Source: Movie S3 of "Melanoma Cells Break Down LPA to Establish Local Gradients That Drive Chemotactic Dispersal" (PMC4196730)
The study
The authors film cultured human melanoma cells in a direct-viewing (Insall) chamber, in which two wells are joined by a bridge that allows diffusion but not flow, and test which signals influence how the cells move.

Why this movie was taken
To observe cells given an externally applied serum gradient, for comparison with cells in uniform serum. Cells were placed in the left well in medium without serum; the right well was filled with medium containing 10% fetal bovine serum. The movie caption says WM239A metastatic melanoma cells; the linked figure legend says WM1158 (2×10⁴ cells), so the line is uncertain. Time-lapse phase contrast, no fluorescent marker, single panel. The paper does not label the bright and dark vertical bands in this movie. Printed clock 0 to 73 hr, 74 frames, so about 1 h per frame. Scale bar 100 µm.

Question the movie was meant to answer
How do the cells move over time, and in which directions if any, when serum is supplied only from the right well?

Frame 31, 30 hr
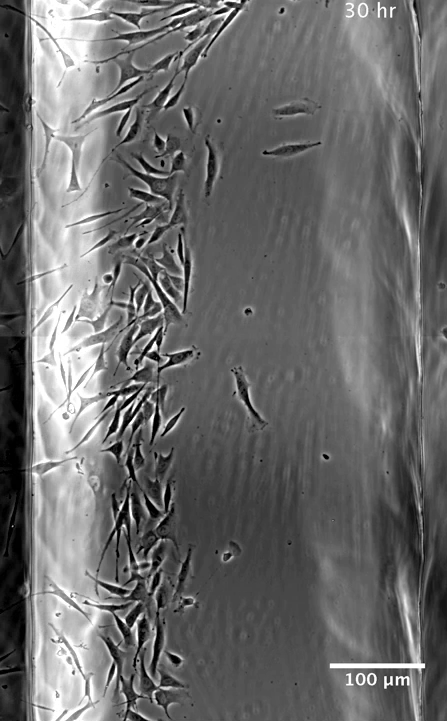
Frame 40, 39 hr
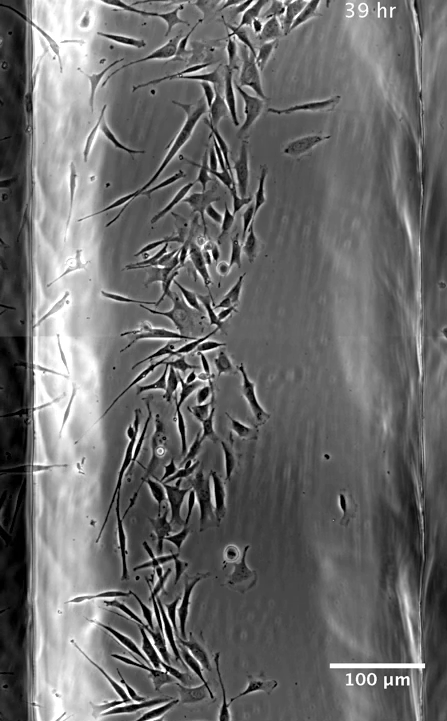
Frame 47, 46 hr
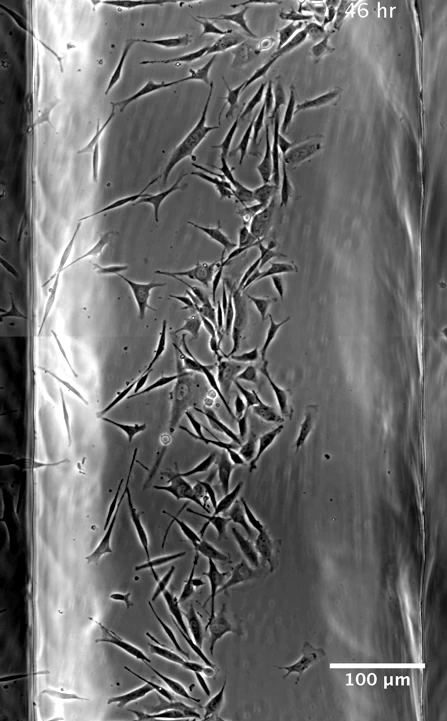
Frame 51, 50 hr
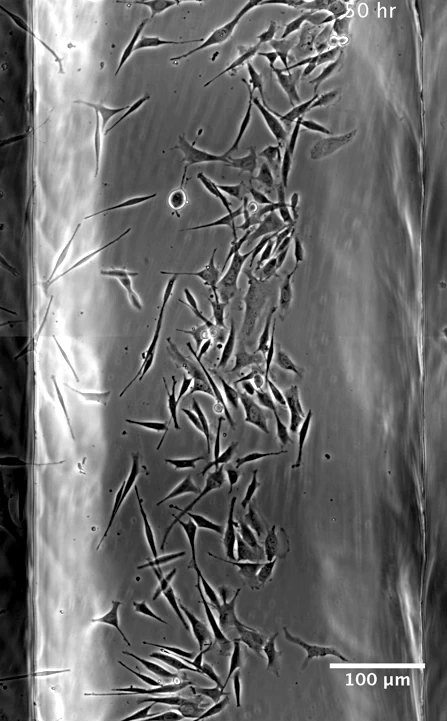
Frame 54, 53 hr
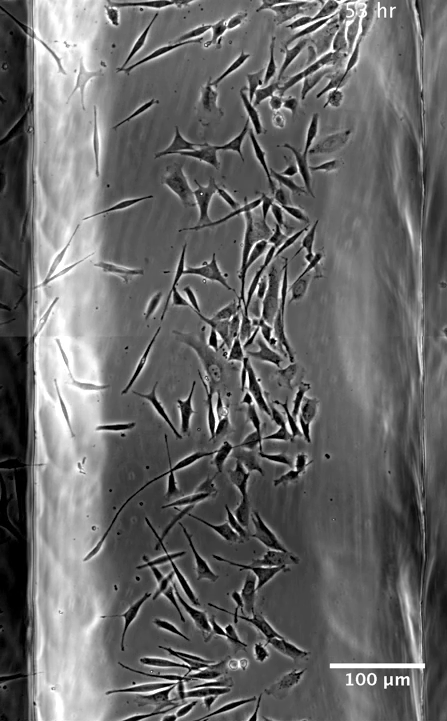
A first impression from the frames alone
Cells closer to serum than the band are worse guided than the band. Seen: a lower runner travels ~120 µm toward serum, retreats ~55 µm, crawls along the bridge and is absorbed. The original bridge cells mostly stay put or reorient until the band meets them. Inference: the gradient beyond the band is shallow or saturating, and the steep part travels with the group. The sample is few cells, and a persistent random walk could produce the same run.

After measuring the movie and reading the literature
Some cells ahead of the crowd lose direction
A few melanoma cells that got well ahead of the main crowd turned back or wandered until the crowd caught up; the source paper already says this about this very movie, though here the cells did at first move toward serum.

First, what is missing. The claim is that cells ahead of the band are worse guided than cells in it. Single band cells could not be followed at one frame per hour, so that comparison was never made, and nothing here measures the attractant.

What is seen: five isolated cells were followed in Movie S3. Two came out of the band, and both turned back. One ran 171 µm toward serum in 12 hours, came back about 50 µm, crawled along the bridge and rejoined the band. The other went 110 µm in 15 hours, then retreated 30 µm and was absorbed. They turned 107 and 75-79 µm ahead of the local edge. Of three cells on the bridge from the start, one stayed put and two crept about 77 µm toward serum, one of these with an uncertain track. So 'mostly stay put' is only partly right. Over their whole excursions the two runners nearly kept pace with the band edge, about 6 µm/h.

The other movies are mixed. In uniform serum, one of two cells followed wandered sideways after a long run, but it turned near the far edge of the bridge; the other, only 31-42 µm ahead, went on forward. In Movie S4 two early bridge cells made almost no progress in 15 hours. Against the claim, 24 of 28 sparse cells in the same serum gradient moved toward serum, as Figures 2 and 5 plot for larger samples. And a persistent random walk explains the runners' net movement well enough (p 0.08-0.25).

The best-supported account, untested here, is that the band consumes LPA and so carries its own readable gradient; beyond it LPA is too high to read. Because diffusion over 400 µm takes hours at most, saturated receptors seem likelier to me than a flat profile. I give the account even odds. Chance in a handful of cells is the main rival.

It is not new. The source paper says of this movie that 'cells ahead of the main group do not respond even when an external gradient is applied', and proposes homogeneously high LPA. Later work by the group develops the saturation version. What is left is a small correction: in these tracks, cells ahead of the band do move toward serum for a time. The suggestion of a working distance of roughly 75-110 µm rests on two cells and was drawn after the fact.

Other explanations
1) Persistent random walk in few cells, including the fact that any long outward run must be followed by something worse (cells become 'ahead' by running out). For: net A and B p = 0.08-0.25; A's turns are smooth (mean cosine 0.73; B 0.48). Against: E and the two S4 bridge cells were not chosen by a run yet made little progress. 35%.
2) Slow or unhealthy cells: C, D, E move only 1.4-3.8 µm/h. Likely contributes for these three; cannot explain A, B or the S1 scout. 10% as the whole answer.
3) Chamber edge: the S1 scout's turn and the late S3 cell are close to the far edge, so edge effects may explain these. A turned about 75 px before it and B further, so less likely for them. 5%.
4) Drift or spliced frames: drift is a few px against excursions of 100-170 µm; under 1%.
5) Attraction back to the band by contact: A and B turned without visible contact. Under 5%.

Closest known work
NEAREST: PMC4196730, the source paper (opened): same movie, observation and interpretation. Left as new: only my tracks, which show that cells ahead do move toward serum at first, so 'do not respond' is too strong for 4 of 5 cells (D uncertain).
PMC4794234 (opened, passages): self-generated gradients in Dictyostelium and simulation; at the very front receptors saturate in the repellent/attractant comparison and those cells drop back. Different cells, no single scouts.
PMC5095226 (opened, passages): models fitted to Dictyostelium and melanoma; saturation slows the front-most cells. Note: for melanoma the best model was overcrowding, which includes saturation. A correction (PMC13692773) was listed in a check, not opened.
PMC7066204 (opened, passages): saturated receptors give no guidance, too few cells fail.
PMC5665449 (opened, passages): LPP3 makes the melanoma LPA gradient; no matching passage on cells ahead.

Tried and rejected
Single band-cell tracks: not linkable at 1 h per frame, so the key comparison is missing. Automatic segmentation: picked up bridge texture and edge strips. Centroid refinement: jumped up to 33 px for B and D. Global edge: saturates at x = 329 px after about f56, and the script stopped on an error after printing A and B. Local edge for C and D before f25 is unreliable, and it can be pulled forward by neighbouring isolated cells. S5: mean advance falls from 98 to 85 to 29 µm from the serum-free to the serum side (rho -0.50, p = 0.007), but direction index does not (rho -0.12, p = 0.53), and cells near the serum run out of bridge, so it does not support the claim; S5 positions were read by eye from a sheet. My earlier draft presented the S1 scout as a clean repeat; a check showed it turned near the far edge and found a second S1 cell that did not turn back, so I narrowed the claim and lowered the probability.

